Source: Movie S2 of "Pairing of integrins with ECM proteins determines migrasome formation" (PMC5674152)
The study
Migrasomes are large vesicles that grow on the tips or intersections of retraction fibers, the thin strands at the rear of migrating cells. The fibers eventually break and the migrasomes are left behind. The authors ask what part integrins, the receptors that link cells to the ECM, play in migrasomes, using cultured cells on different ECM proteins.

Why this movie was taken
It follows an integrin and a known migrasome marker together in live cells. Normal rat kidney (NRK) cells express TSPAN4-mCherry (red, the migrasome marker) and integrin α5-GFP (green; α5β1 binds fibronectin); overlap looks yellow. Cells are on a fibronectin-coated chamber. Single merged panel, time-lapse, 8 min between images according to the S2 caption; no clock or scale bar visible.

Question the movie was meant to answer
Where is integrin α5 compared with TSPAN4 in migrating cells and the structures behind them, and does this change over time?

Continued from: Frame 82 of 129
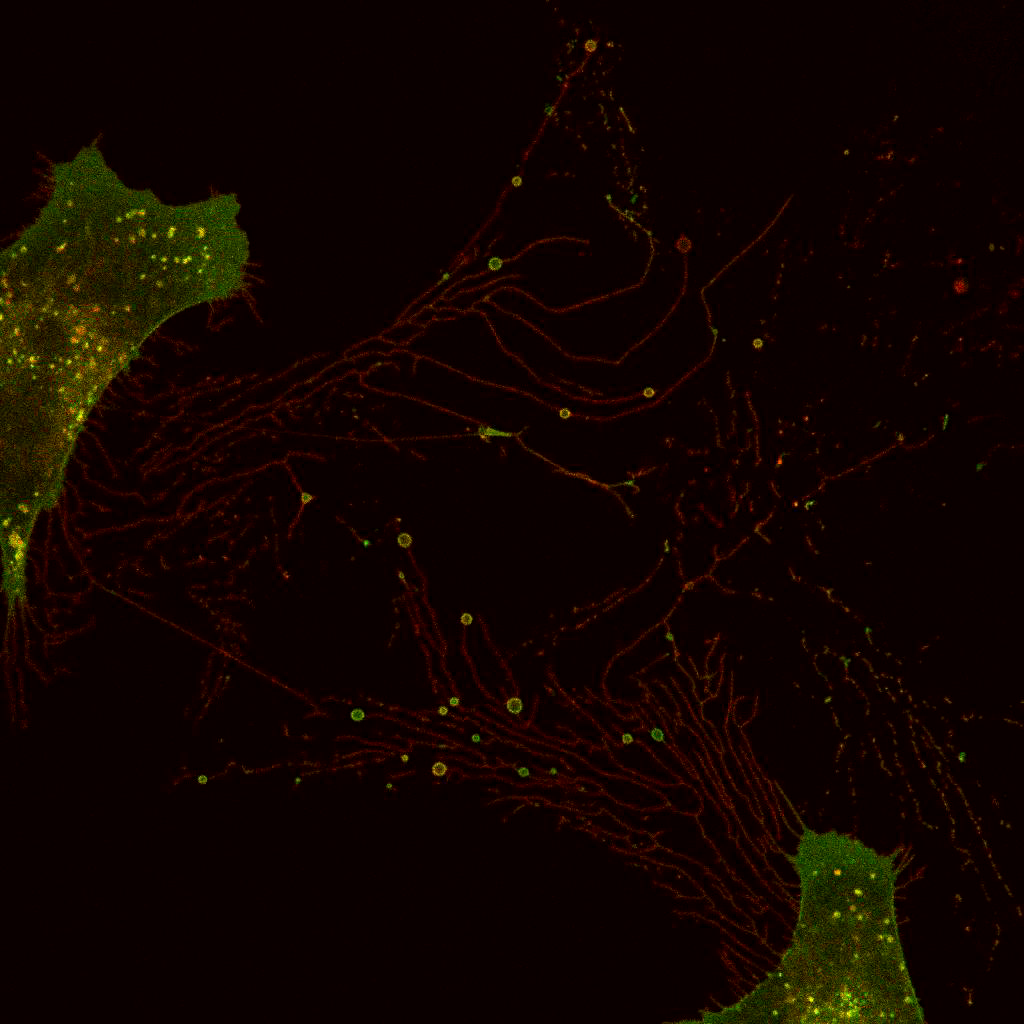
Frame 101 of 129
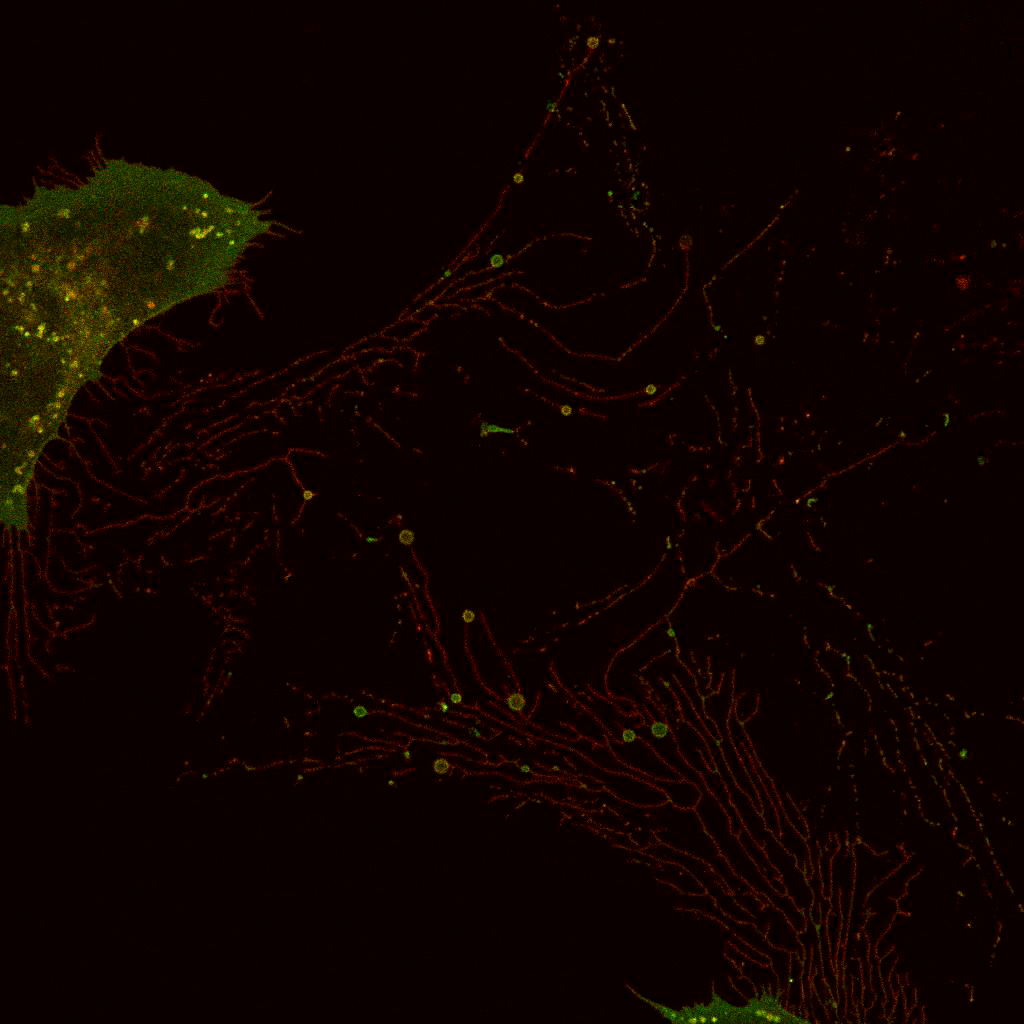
The lower cell has almost left the field, laying down the densest fan of fibers so far. Its rear first narrowed to an α5-rich taper, then withdrew fast, probably as contraction overcame the remaining tail adhesions. The new fan is TSPAN4-dominated and nearly bare of α5 spots, apart from a few on strands along the tail's path, again fitting delayed enrichment.

Older fibers are disintegrating across the upper cell's network. The long strand linking it to the lower fan broke early; other fibers then became beaded and gapped. Two migrasomes stayed in place as the fiber joining them fragmented, and the α5-rich anchor outlasted strands on both sides, supporting independent grip on fibronectin.

On the lower cell's older fan, some rings swelled further, while others collapsed late into small or irregular α5-bearing remnants. A dual-labelled vesicle already sitting on a branch point near the upper cell changed from a triangular to a round outline while its fibers stayed attached, perhaps as their pull on it slackened. The upper cell drew its side lamella to a point and shortened its tail, shedding parallel fibers.

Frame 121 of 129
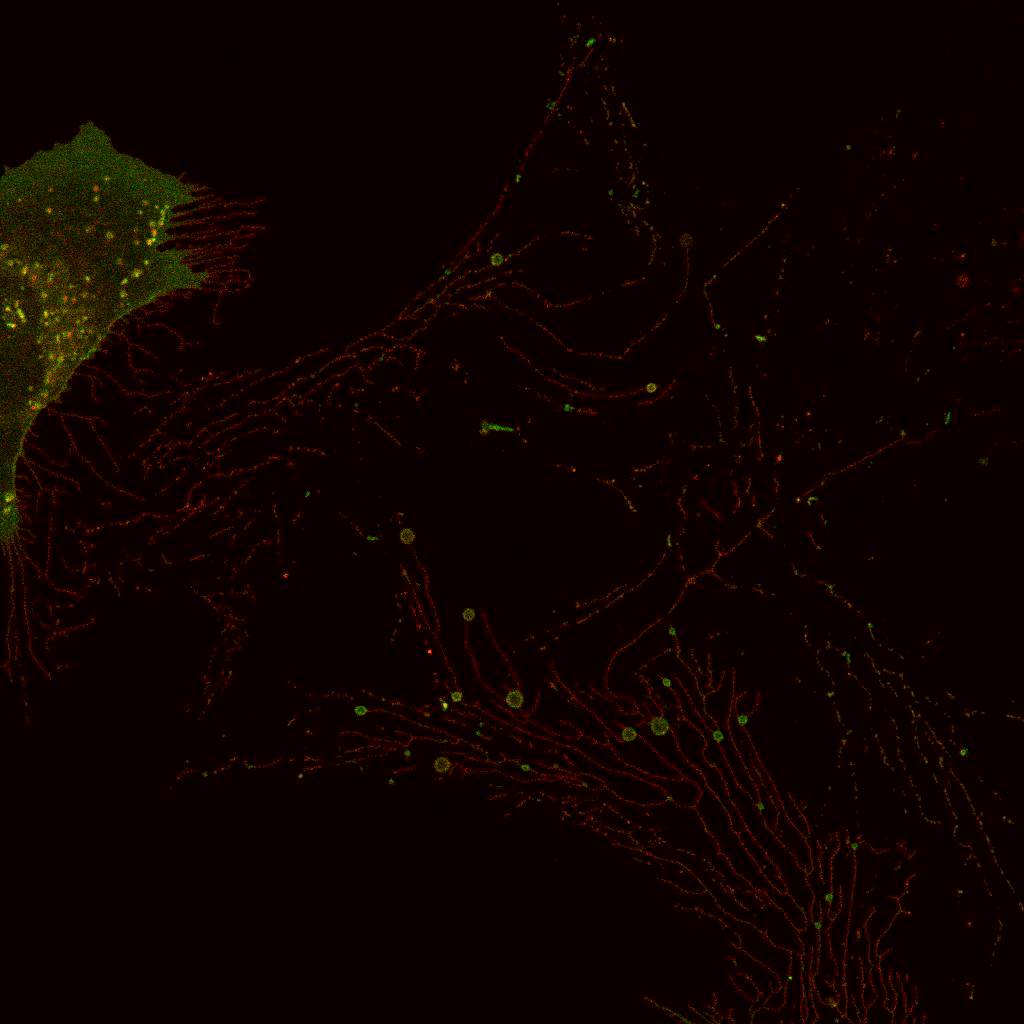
The old migrasomes are collapsing, and they leave their integrin behind. Five vesicles carrying both markers failed one after another, including the one at the far tip of the longest upper fiber, which held its ring until late. Each shrank in place to a small, often flattened α5-rich patch with little TSPAN4. Probably the α5 was bound to fibronectin on the underside and stayed attached while the rest of the membrane was lost. One of these vesicles lost its fiber before collapsing. An α5-rich spot can therefore be either a precursor or a remnant, and only its history tells which.

Meanwhile the lower cell's fan, nearly bare before, gained α5 spots, first on its older part and then nearer the departing cell, which has now left the field. Some are already small rings, again fitting enrichment set by fiber age. A few larger rings there kept swelling.

The upper cell withdrew its side lamella, its edge bowing inward between anchored points as parallel, TSPAN4-dominated fibers lengthened.

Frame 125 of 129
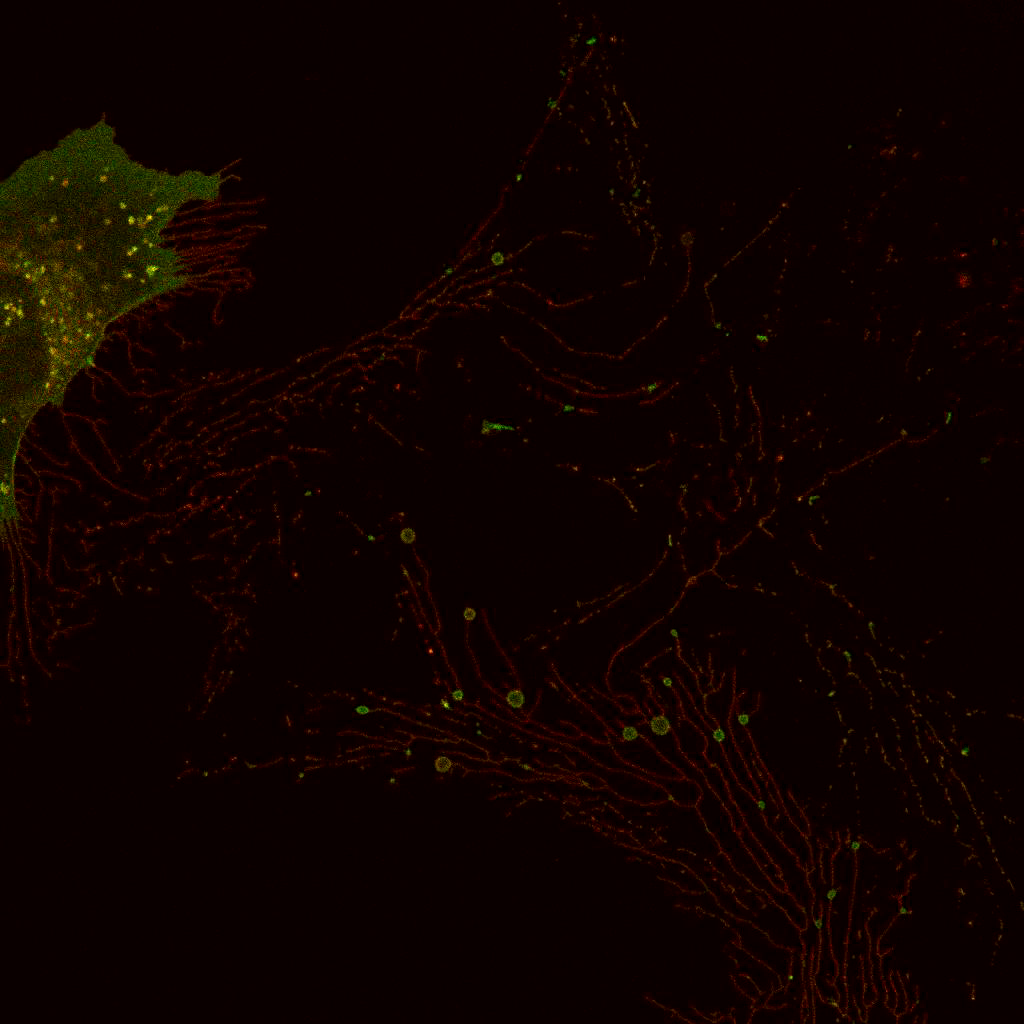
Integrin α5 is still being sorted along the abandoned fibers while older migrasomes fail. The dual-labelled migrasome on the curved fiber in the old network has now collapsed to a small α5-rich patch in the same place. Its fiber persists in pieces, which again suggests that matrix-bound integrin outlasts the rest of the vesicle's membrane. On the departed lower cell's newest fan, another α5 spot has appeared on a side fiber and a neighbouring spot has swollen slightly. No cell body is in view there, so this enrichment probably redistributes α5 already in the fiber membrane. The large rings on the older fan barely changed, so migrasome lifetimes differ widely.

The upper cell pushed its trailing corner out over bare matrix, beside its parallel fibers. Two short strands at the new tip could be filopodia or fibers from a brief retraction. The lobe just below withdrew, lengthening its TSPAN4-dominated fibers, and the tail shortened slightly.

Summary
Migrating NRK cells shed rear membrane as retraction fibers held on fibronectin, and migrasomes grow on those fibers. The file holds only 27 separate time points, each repeated for four or five frames, so at 8 min apart the movie spans about 3.5 h. At the start, TSPAN4 dominated most fibers, integrin α5 dominated the cell bodies, and older migrasomes varied in content. By 16 min (frame 10) the upper cell had withdrawn its tail, and α5-rich spots had appeared at bends, junctions and tips of its fibers. By 40 min (frame 25) several had swollen in place into rings. The lower cell's fan repeated this sequence, with spots by 80 min (frame 49) and rings by 104 min (frame 63). Its last dense fan was nearly bare at 168 min (frame 101), but carried spots and small rings by 200–208 min, as the cell left view. Meanwhile older fibers beaded and broke, and migrasomes collapsed from early on; between 168 and 208 min at least six shrank to small α5-rich patches. Several large rings outlasted them.

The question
Integrin α5 is in the cell surface and intracellular puncta, many shared with TSPAN4. Behind the cells, TSPAN4 marks the fibers along their length, while α5 concentrates in spots and migrasomes, where the markers often overlap. This changes over time: new fibers look nearly bare of α5 spots, spots appear later, many become dual-labelled rings, and many collapsed vesicles keep mainly α5 (frames 1, 10, 25, 49, 101 and 125). The order of arrival can be estimated. Among 22 spots followed from their start, α5 reached half its rise more than 2 min before TSPAN4 in 16 or 17, and after it in one. The typical lead, about 4 min, is shorter than the 8-min sampling, so the order is a consistent trend rather than a precise delay. It agrees with other work in which α5 foci form before TSPAN4 is recruited (PMC10397319) and early swellings carry little TSPAN4 (PMC9950420). The movie does not show whether α5 is needed for migrasome formation.

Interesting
First, α5 spots kept arising on the last fan while the lower cell was reduced to a sliver at the field edge, and one appeared after it had gone (frames 101–125). Integrin already in the fiber membrane may cluster without further delivery from the cell body. I am confident of the appearance, less so of the source, since fibers could still connect outside the field. Severing fibers with a laser, then photobleaching or photoconverting α5 on them, would test this.

Second, collapsing migrasomes left α5-rich patches where they had stood (clearest in frames 101–125). The one at the far tip of the longest fiber lost nearly four-fifths of its TSPAN4 but under a fifth of its α5 within one 8-min step. Bound integrin may hold the basal membrane after the rest is lost. The residues are clear; the mechanism is a guess, and not every collapse leaves mainly α5. A membrane dye, a luminal marker and active-β1 staining, with and without fibronectin-binding blockade, would help.

Third, some rings shift toward TSPAN4 as they age. At that same far tip the TSPAN4-to-α5 ratio nearly doubled between frames 10 and 49, while the ratio in the upper cell body stayed almost constant, so unequal bleaching is an unlikely cause. My confidence is moderate, because other rings kept a steady balance. Raw separate-channel quantification with swapped fluorophores would test it.

